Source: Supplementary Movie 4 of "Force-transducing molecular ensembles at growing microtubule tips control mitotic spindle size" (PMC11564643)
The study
The authors use purified proteins, optical traps, simulations and human cells to ask how the minus-end directed motor HSET (kinesin-14), the plus-tip tracking protein EB3 and dynamic microtubules contribute to forces between microtubules of opposite orientation.

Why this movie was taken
It is part of a cell-free assay on single pairs of microtubules. Stabilised seeds are fixed to a passivated coverslip, and dynamic microtubules grow from them in porcine brain tubulin (part labelled with Alexa 647), with EB3 and HSET present (100 nM EB3 and typically 10 nM HSET in this assay; the exact HSET dose for this movie is not stated). Pairs with plus ends in roughly antiparallel orientation were selected. Single panel, three-colour fluorescence overlay. The colour key is not given; the microtubules appear blue, with mGFP-EB3 and mCherry-HSET probably green and red. The printed clock runs from 00:00 to 02:57 (min:s), about 2 s per frame. Scale bar 5 µm.

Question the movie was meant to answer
In the presence of both EB3 and HSET, what happens over time to the position and shape of two antiparallel microtubules, and to the fluorescent signal along them?

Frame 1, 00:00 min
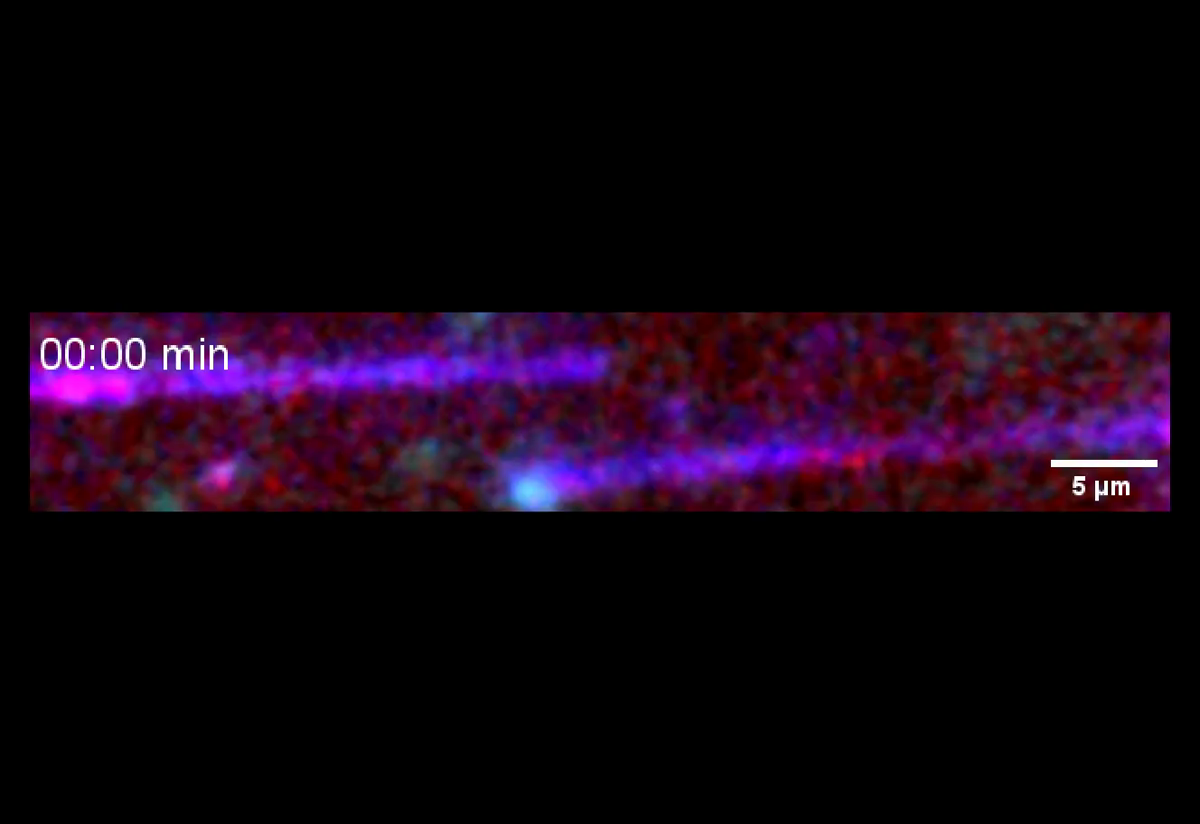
The system is a minimal version of a spindle overlap: two dynamic microtubules, each growing from an anchored stabilised seed, with their plus ends pointing toward each other. GTP-tubulin adds at each plus end, and EB3 recognises the freshly added lattice, so it marks growing tips as a comet. HSET binds one microtubule with its motor domains and another with its tail, and steps toward minus ends. In other work, EB proteins recruit kinesin-14s to growing tips, where the motor could catch a neighbouring microtubule. Between antiparallel microtubules, HSET should draw the minus ends together and increase overlap. Because the seeds are fixed, that force would probably appear as zippering, tension or bending, and this is what the movie tests.

At the start the two microtubules are not yet crosslinked. They run nearly parallel, about 5 µm apart, with their ends passing each other by only a few micrometres. The lower microtubule ends in a bright spot, probably an EB3-loaded growing plus end, while the upper one's free end lacks a clear comet, so it may be growing slowly or paused. HSET is probably spread thinly along both lattices; the bright stretch at the upper microtubule's far end is probably its seed with bound motor.

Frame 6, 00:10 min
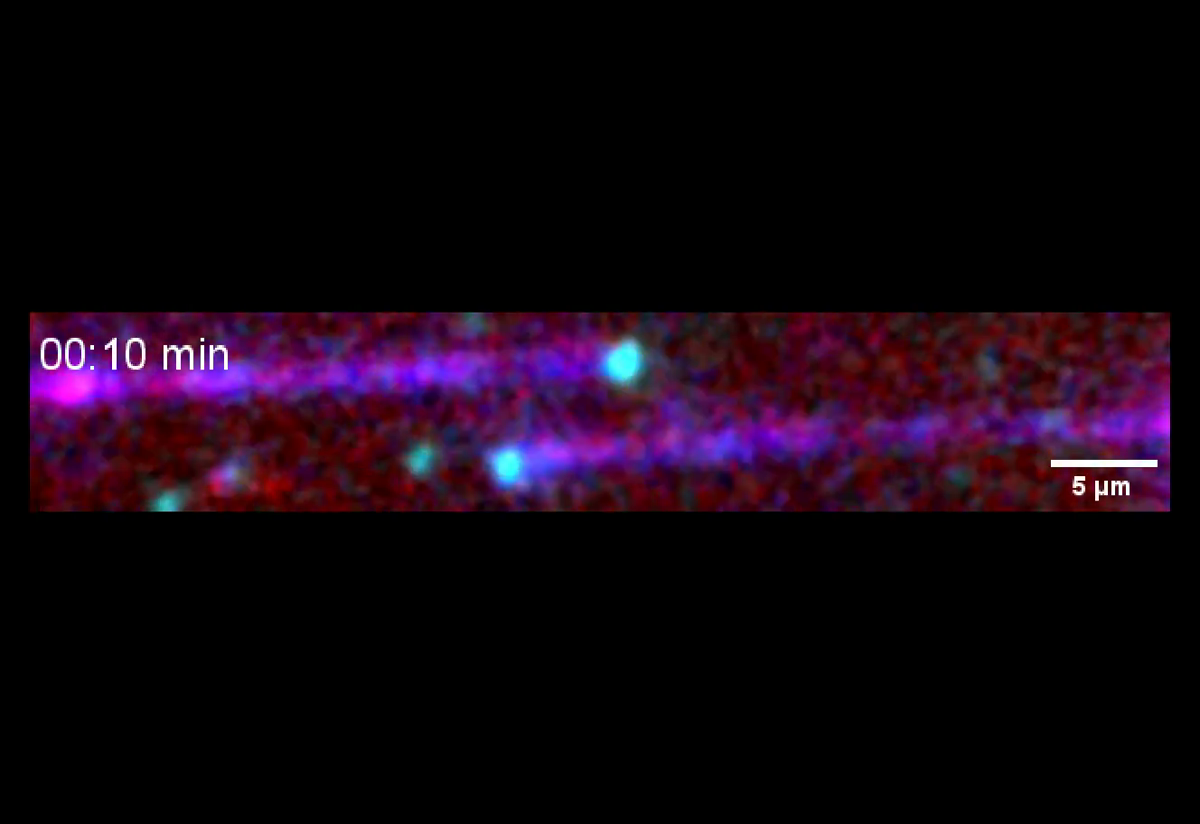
Both plus ends are growing past each other, so the stretch where the two microtubules run side by side lengthens before any crosslink has formed. Each tip advances roughly 0.7–0.8 µm in 10 s, fast but plausible for plus ends growing with EB3. By 00:08–00:10 the upper tip carries a compact, bright, probable EB3 comet, as expected for a cap of newly added tubulin. That tip was already creeping forward with only faint signal, so my earlier suggestion that it was paused looks doubtful.

The lower tip's signal fades and returns between frames while its end swings sideways. At 00:02 and 00:08 the tip swings out to the edge of the field and is partly lost from view, and thermal bending may also lift the unanchored segment out of the illuminated layer, so repeated EB3 loss need not be invoked. The microtubules remain about 4–6 µm apart, far beyond the reach of an HSET molecule, and neither is steadily drawn inward. HSET shows no distinct build-up at either tip, though weak recruitment could be hidden.

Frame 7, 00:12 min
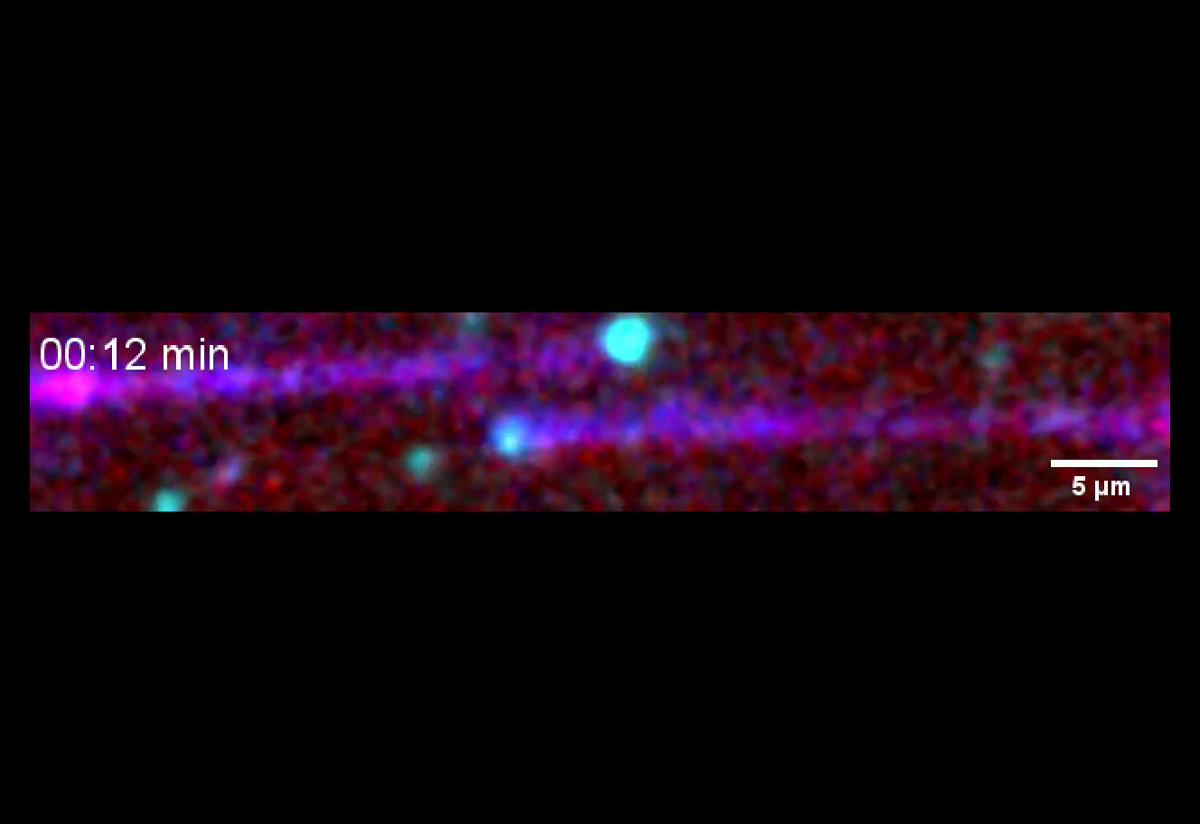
The two microtubules are still bending independently of any crosslink. In about 2 s both free ends swing roughly 1 µm sideways in the same direction, while the upper seed and the spots on the coverslip stay put, so this is not stage drift. The lattices come closer, from about 4 to 3.4 µm, but the two probable EB3-marked tips keep almost the same spacing, as the upper one moves off in the direction the lower one follows. Thermal bending, perhaps with a little shared fluid flow, explains this better than motor force, and the gap is still far beyond an HSET molecule's reach.

The upper tip keeps its strong probable EB3 comet, which suggests its cap of new tubulin persists, although the lattice just behind it fades, probably because that flexible stretch has lifted or moved during exposure. The lower comet dims, but one frame cannot separate lost EB3 from a change in height. Neither tip advances measurably beyond this motion, and HSET still shows no clear accumulation in the side-by-side stretch.

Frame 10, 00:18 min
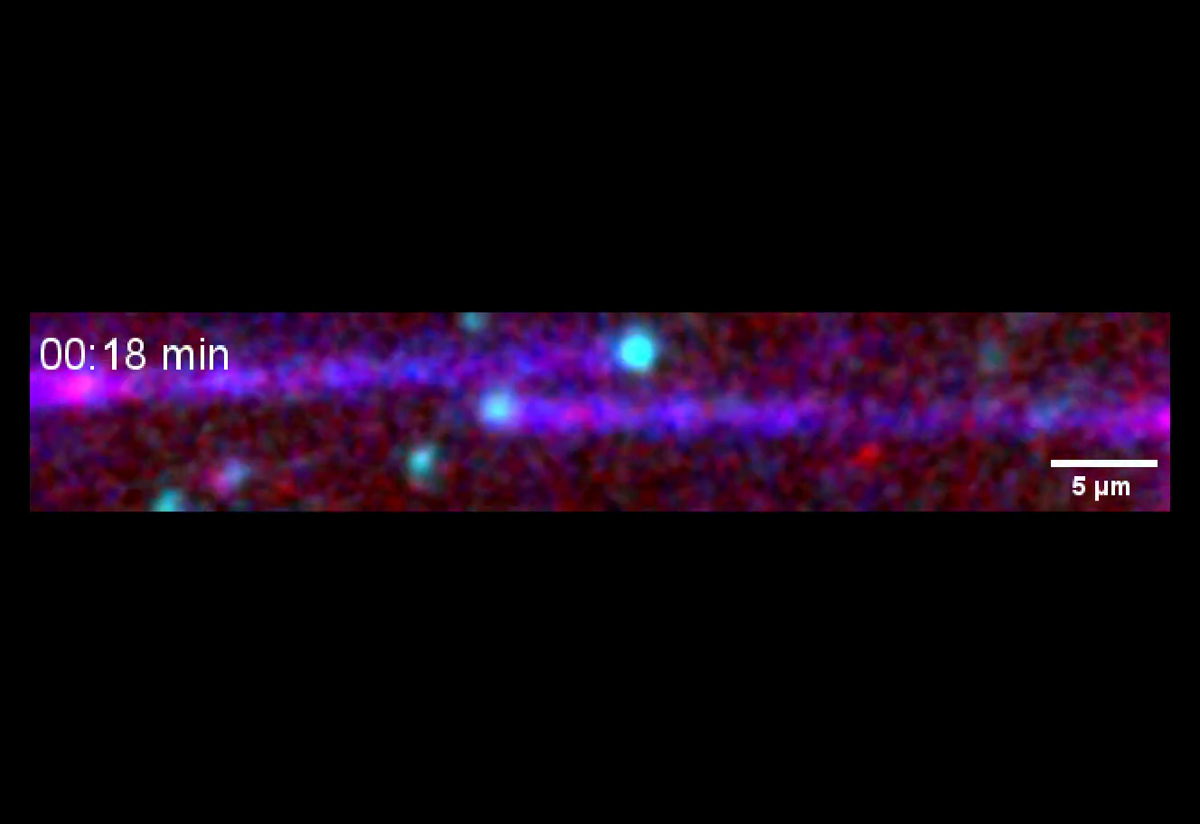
Both plus ends keep growing past each other. Each gains about 0.5 µm in 6 s, roughly 5 µm/min, so the side-by-side stretch lengthens from about 5.5 to 6.5 µm. Both tips retain a probable EB3 comet, and the lower one flares strongly at 00:16. Its earlier dimming was therefore probably a change in height or focus rather than lost EB3.

The lower microtubule drifts toward its neighbour, the lattice gap falling from about 3.4 µm at 00:12 to 2.7 µm at 00:14 and 2.5 µm at 00:16–00:18, the closest so far. Its free end is still mobile: at 00:16 the comet sits about 1.5 µm off its own lattice, which means the tip moved that far between the EB3 and tubulin exposures, and at 00:18 both lie together again. Fast back-and-forth motion of this kind looks like thermal searching rather than a steady pull. No contact or lasting HSET build-up is visible, and the gap still exceeds the motor's reach. Growth and bending are probably raising the chance of an encounter that HSET could then capture.

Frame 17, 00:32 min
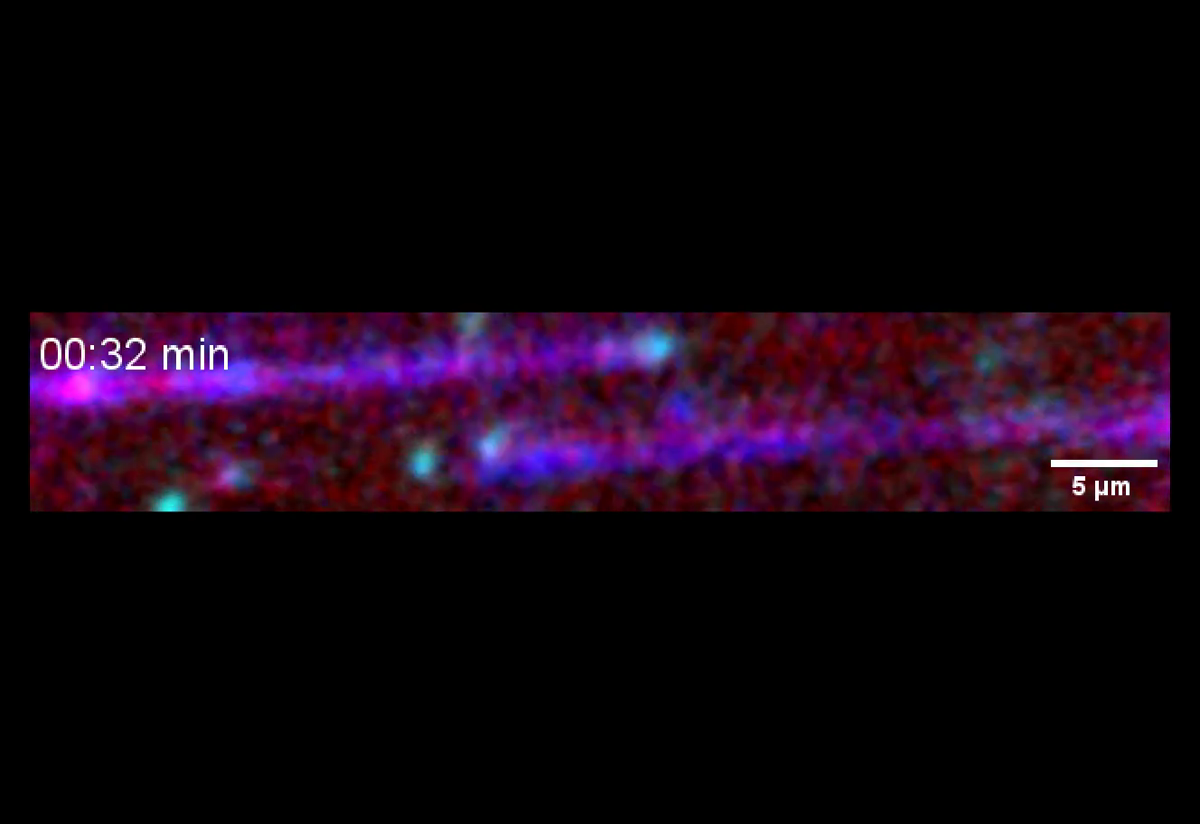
The two microtubules remain uncaptured, although the lower one's free end spends about 12 s close to its neighbour. From 00:18 to 00:30 its lattice stays roughly 2–3 µm from the upper one, reaching about 2 µm at 00:28–00:30, then swings away by more than 2 µm within 2 s, reopening the gap to nearly 5 µm. A transient HSET or EB3–HSET tether could explain such a pause and release, but no contact or motor build-up marks one. Slow thermal bending of a long, end-anchored filament, or flow, is the simpler reading. At 00:32 the lower comet again sits off its lattice, as expected if the tip was moving between colour exposures.

Growth continues meanwhile: the upper plus end gains nearly 1 µm and the lower perhaps 0.4 µm, bringing the side-by-side stretch to about 7.5 µm. The upper probable EB3 comet, very bright until 00:26, disappears at 00:30 but returns at 00:32 at the advanced tip, so a brief height change explains this better than catastrophe.

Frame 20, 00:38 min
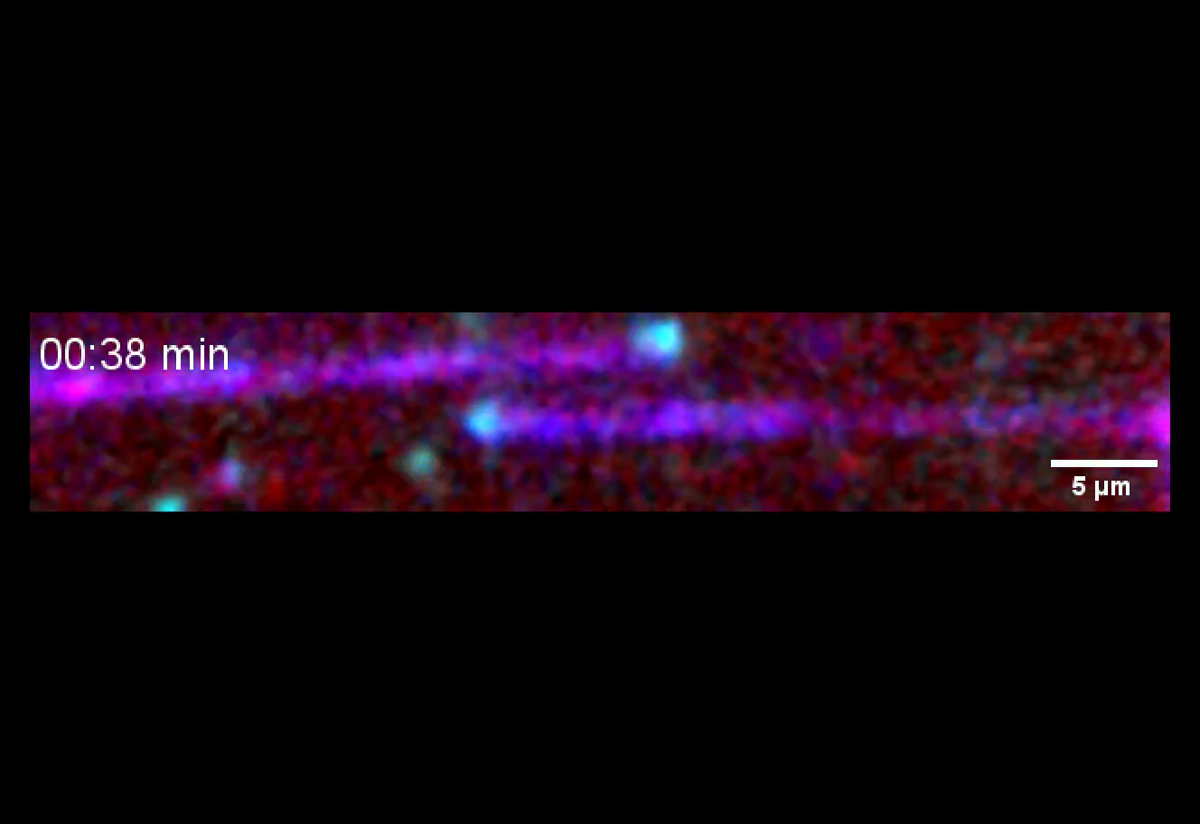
The microtubules are still searching for each other without a crosslink. The lower one's lattice swings back and forth in every frame: its gap to the neighbour goes from nearly 5 µm at 00:32 to about 3 µm at 00:34, back to nearly 5 µm at 00:36 and to just over 3 µm at 00:38. The probable EB3 comet, imaged at a slightly different moment, is displaced from the lattice at 00:34 and 00:36, so the tip moves appreciably within a single frame. Because the excursions go both ways, and the upper tip shifts slightly away from its neighbour during the last return, thermal bending, perhaps with some flow, explains them better than HSET pulling. The long, seed-anchored segment stays flexible, as expected without a tether.

Both plus ends keep their probable EB3 comets. The upper comet nearly vanishes at 00:36 and returns brightly at 00:38 without tip retreat, again favouring a height change over cap loss. Growth adds perhaps 0.3 µm per tip, barely above positional noise, giving a side-by-side stretch of about 8 µm. Probable HSET signal shows along the upper microtubule's distal lattice at 00:36, when its tubulin signal is weak there, consistent with thinly bound motor rather than build-up between the filaments.

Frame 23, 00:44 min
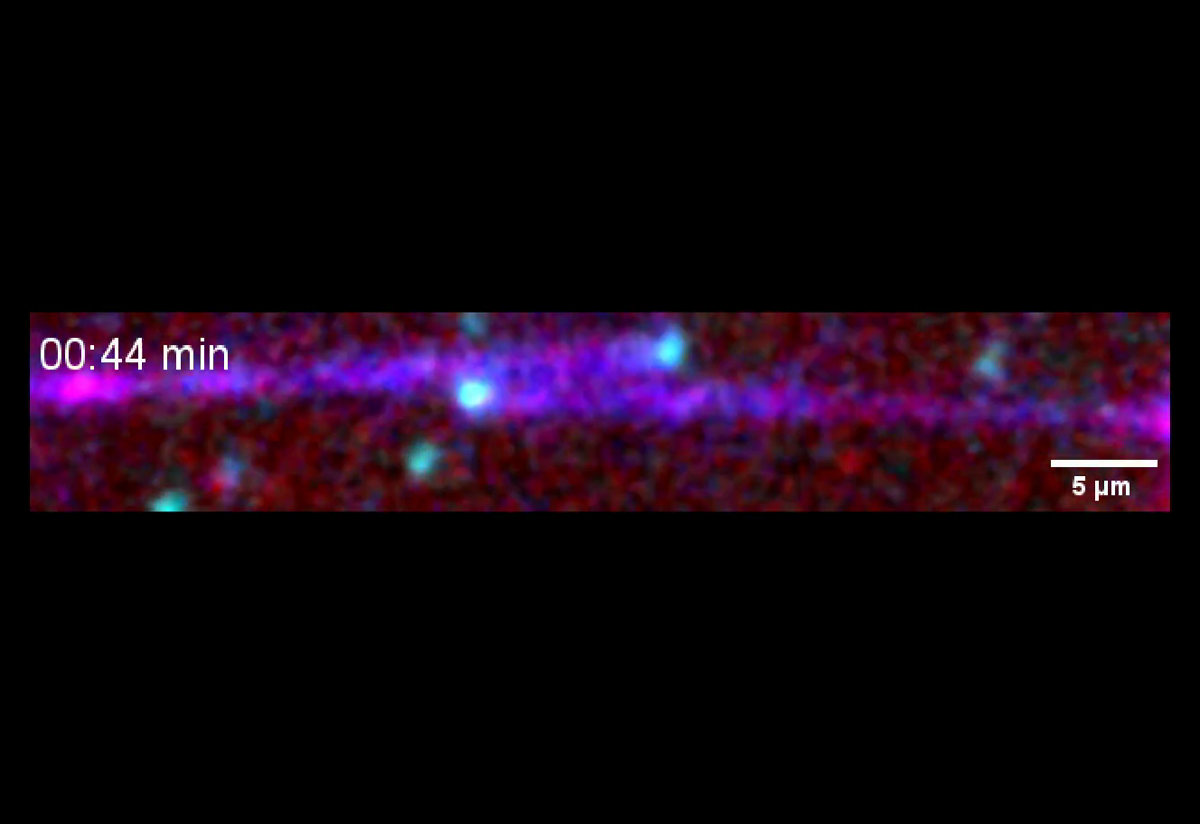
The two microtubules make their closest approach so far, and this could be the start of capture. Until 00:42 the lower one's free end stays about 3 µm from its neighbour. Within the next 2 s it swings inward by about 1.7 µm, while the upper tip shifts roughly 0.5 µm toward it and both anchored ends stay put. The gap falls to about 1.5–1.7 µm near the lower tip and 2–2.5 µm at the upper tip, with blurred tubulin signal between them. Mutual approach is what an HSET crosslink would produce, but earlier swings were as fast and reversed, so thermal bending remains sufficient.

The lower plus end still grows at about 5 µm/min and the upper more slowly, nearer 2 µm/min, extending the side-by-side stretch to about 9 µm and giving HSET more lattice to bridge. Both tips keep their probable EB3 comets. Probable HSET signal at the lower comet nearly doubles at 00:44 while the upper comet shows no such rise, hinting at HSET joining the tip that approaches its neighbour, though one noisy frame cannot establish recruitment. No distinct motor build-up lies between the filaments.

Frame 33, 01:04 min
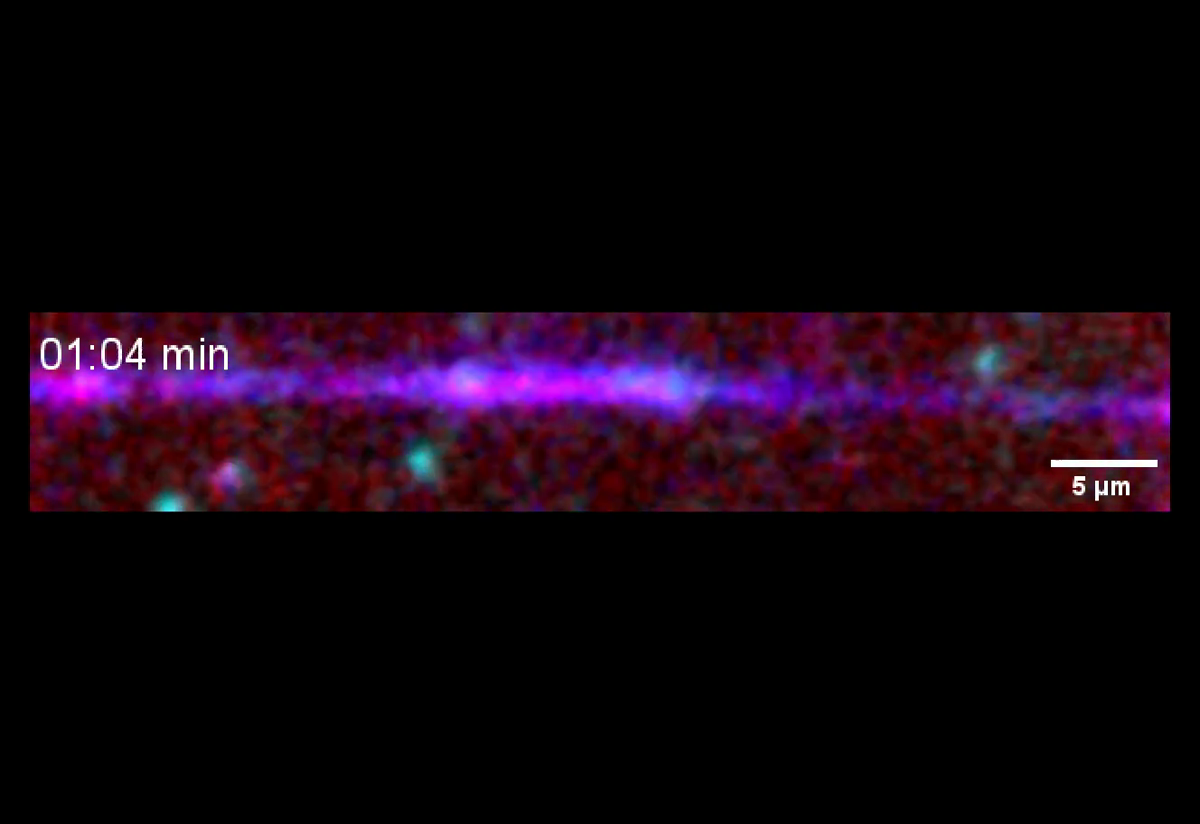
The two microtubules are captured and zipper into one antiparallel bundle, probably crosslinked by HSET. Through 00:48–00:50 they are still loosely apart. By 00:54 the lower microtubule's plus end, with its probable EB3 comet, lies against its neighbour, while the upper tip still stands 2–2.5 µm away. At 00:56 that gap is about 1 µm and by 00:58 it has closed, and the pair stays joined through 01:04, unlike the earlier reversible swings. The 00:44 approach was therefore a prelude rather than secure capture.

Probable HSET signal rises sharply along the overlap at 00:56, within about 2 s, and from then on exceeds the sum of the two single lattices, so superimposed filaments alone do not explain it. Motors that bind both filaments probably stay longer, and each bridge brings neighbouring lattice within reach of the next. Contact begins near the EB3-loaded lower tip, where HSET signal is also high, which fits tip-assisted capture, but chance contact remains possible.

Continued plus-end growth helps lengthen the overlap to roughly 11–12 µm. The lower comet is much weaker at 01:04 without clear retreat, so cap loss is unproven.

